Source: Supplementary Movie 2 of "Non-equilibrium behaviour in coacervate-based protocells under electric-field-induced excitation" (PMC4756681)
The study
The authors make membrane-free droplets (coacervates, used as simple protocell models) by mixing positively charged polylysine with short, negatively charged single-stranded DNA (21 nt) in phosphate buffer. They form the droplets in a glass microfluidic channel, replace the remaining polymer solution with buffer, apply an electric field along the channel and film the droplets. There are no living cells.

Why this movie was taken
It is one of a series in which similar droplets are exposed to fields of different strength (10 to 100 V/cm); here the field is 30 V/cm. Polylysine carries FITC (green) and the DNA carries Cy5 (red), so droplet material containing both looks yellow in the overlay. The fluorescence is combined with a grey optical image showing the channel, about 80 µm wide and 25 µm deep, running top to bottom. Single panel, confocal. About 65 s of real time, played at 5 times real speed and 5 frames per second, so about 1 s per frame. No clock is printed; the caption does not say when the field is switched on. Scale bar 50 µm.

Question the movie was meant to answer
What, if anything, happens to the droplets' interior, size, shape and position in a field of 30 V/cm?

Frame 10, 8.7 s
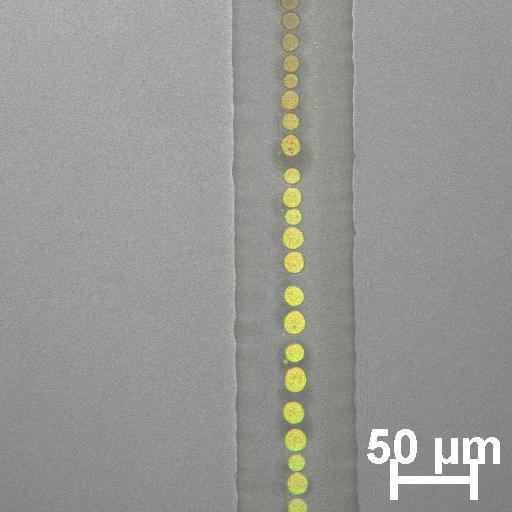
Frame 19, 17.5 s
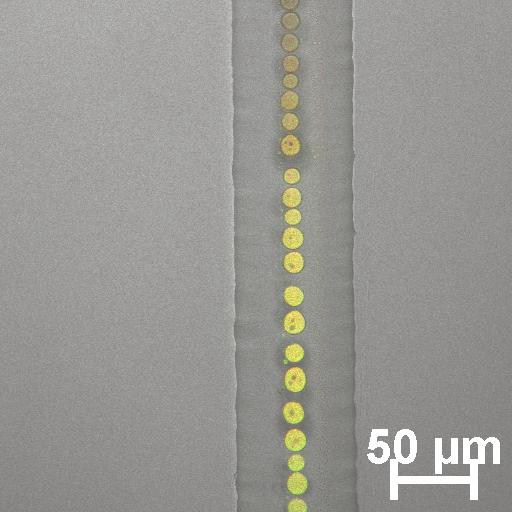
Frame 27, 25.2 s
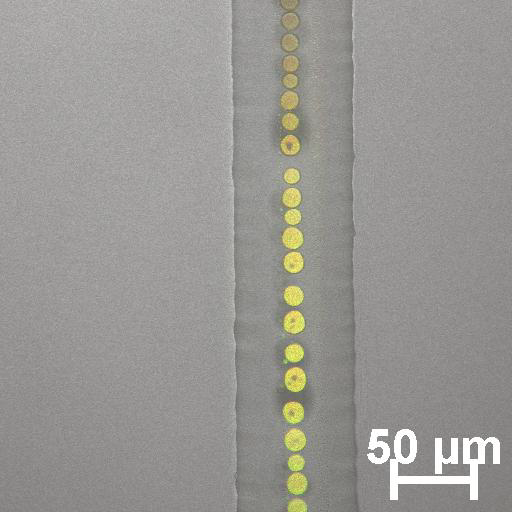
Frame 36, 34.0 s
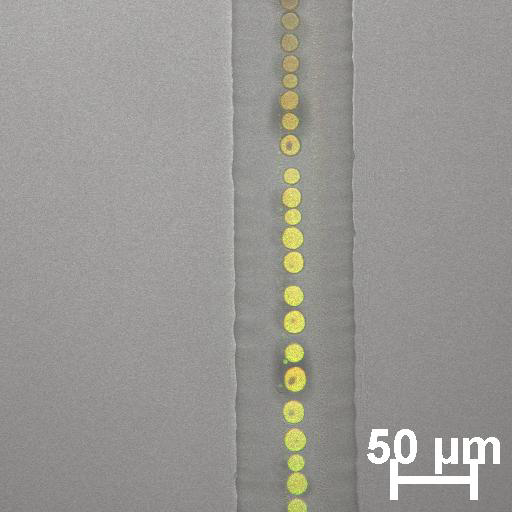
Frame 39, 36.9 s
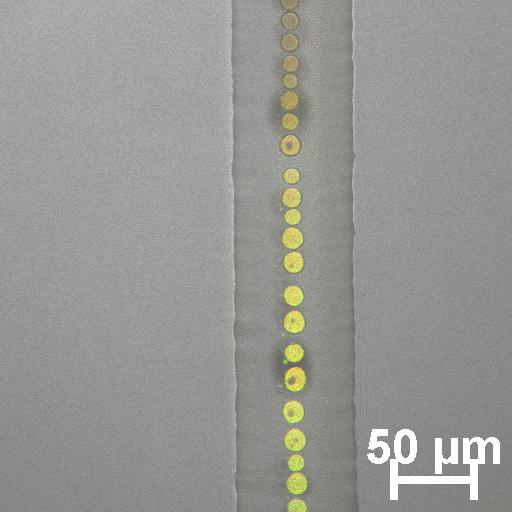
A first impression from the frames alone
A steady field makes internal vacuoles nucleate, merge and disappear, out of step between neighbouring membrane-free droplets. Seen: at 0 s the droplets are filled. Pockets low in both dyes open in one large droplet by about 8.7 s and in several more by 17.5 s. They move, merge (20-24 s) and disappear at different times in different droplets, while outlines and positions stay nearly fixed. Established: opposite charges pull polylysine and DNA in opposite directions in a field. Inference: the dense liquid is driven into repeated internal phase separation, and each droplet runs its own nucleation and release process rather than following the field in step. This is active, non-equilibrium behaviour from a two-component droplet without chemistry or a membrane.

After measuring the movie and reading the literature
Electric field opens transient holes in polymer droplets
In a 30 V/cm field, clear empty pockets open in 4 of 20 tracked membrane-free droplets, one of them vanishes suddenly, and those left shrink after the field apparently goes off, which is largely what the source paper already reports.

What this movie cannot show comes first. It has no z-stack, raw channels or field clock, and it contains one abrupt pocket loss and one weak return. It therefore does not demonstrate repeated cycles at 30 V/cm, nor why pockets form.

It does show holes opening in liquid drops. Of 20 tracked droplets none has a pocket at frames 1, 5 or 9, and 4 develop clear ones, first sustained at frames 13 to 21. In the earliest droplet several pockets become one. In another, a 64-pixel pocket is gone one frame later, as expected if it broke through the surface, though a single plane cannot prove that. Bright droplets mostly keep position and size. The responders are larger than the rest (p=0.016, 4 against 16), but small droplets here are often dim, and some equally large ones stay filled.

At 10 V/cm, 0 of 20 droplets have pockets; at 40, 50 and 70 V/cm most do at some time. The same ageing array seems to have been reused, so strength and history are confounded.

The reader says that neighbours run out of step. This holds for onset. The ending differs. A top-bottom colour difference inside the droplets switches at frame 3-4 in 20 of 20 droplets and back at about frame 52-54 in 15 of 16. I infer that these are field-on and field-off. All 3 droplets then holding pockets, one of them weak, lose them progressively. In other movies the decline is incomplete: 4 of 13, 1 of 8 and 3 of 6 droplets still hold a pocket at the end of the 40, 50 and 70 V/cm movies.

The paper already reports this: 1-3 random vacuoles in stationary droplets at 30-40 V/cm, fusion, stochastic release and arrest at field-off. Calcein enters vacuoles at 30 V/cm itself (Fig. 4), so watery content is well supported; the osmotic cause is the authors' argument and untested here. Direct separation of opposite charges is disfavoured, because the end labelled negative turns redder. Osmotic vacuole cycles are also known in enzyme-digested DNA droplets.

What I did not find in the paper is the fast colour polarisation. It recurs at 10, 40 and 50 V/cm, but is not sustained at 70 V/cm and could come from FITC pH response, flow or a small channel shift. An unopened 2018 follow-up may cover it. The reader's finding is sound in outline, already published, and of low remaining interest.

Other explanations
1. Pre-existing pockets drifting through the focal plane. For: single plane; dim top droplets. Against: 0 of 20 before onset, 0 of 20 at 10 V/cm, vertical in-plane drift <=0.05 px (axial drift not measurable). 0.03 for the whole effect, about 0.3 for any single loss.
2. Buffer exchange alone. For: Supp. Fig. 3 shows field-free vacuoles at higher concentration. Against: onset follows the inferred switch in 4 of 4 movies with pockets. 0.03.
3. Direct electrophoretic separation of the two polymers. For: a colour gradient arises along the field. Against: pockets lose both dyes, and the gradient has the opposite sign to simple migration: the end labelled negative turns redder. 0.1.
4. Size-set rather than random nucleation. For: pocketed droplets are larger (median 475 vs 332 px, 4 vs 16, Mann-Whitney p=0.016). Against: equally large ones stay clear (y=237, 439), and the small top droplets are also dim, which biases the test. Some size bias 0.6; full size control 0.15.
5. Late decline coincidental with inferred field-off (only 3 droplets). 0.1.
6. Bleaching or display scaling: local, moving and recovering pockets argue against. 0.01.

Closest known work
Nearest, opened: PMC4756681, the source: same phenomenon, same field, same explanation. Left over from the reader's finding: only per-droplet timing and counts.
PMC10275875 (opened at passages): cycles of vacuole appearance, growth and bursting in DNA nanostar droplets, osmotic explanation; driven by restriction enzymes, no field.
PMC9372540 (opened at passages): coacervates moved by fields near 10 V/cm, internal convection; mentions vacuolisation only in citing Yin et al. 2018, Soft Matter ('Electric field-induced circulation and vacuolization...'), which I could not open or find and which may cover the remainder.
PMC13616953 (opened at passages): electrically driven formation and dissolution; no vacuoles matched.
PMC10847435 (search hit only, not opened): multicompartment coacervates by evaporation.

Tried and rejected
The first pocket measure (fixed eroded mask) gave edge false positives, such as y=352 after a 2 px shift; replaced by per-frame segmentation, which misses faint pockets. My earlier draft said 17 of 18 droplets polarise; a check gives 18 of 18 on (two by <=0.009), 17 of 18 off. It also said size plays no part; a check shows a size bias (p=0.016, confounded by focus), so that was withdrawn. It implied that pockets clear at field-off generally; survivors at 40, 50 and 70 V/cm led me to narrow this. Timing statistics of release could not be tested (1 abrupt event). No repeated or spliced frames. Clipping 0.3-0.9%.

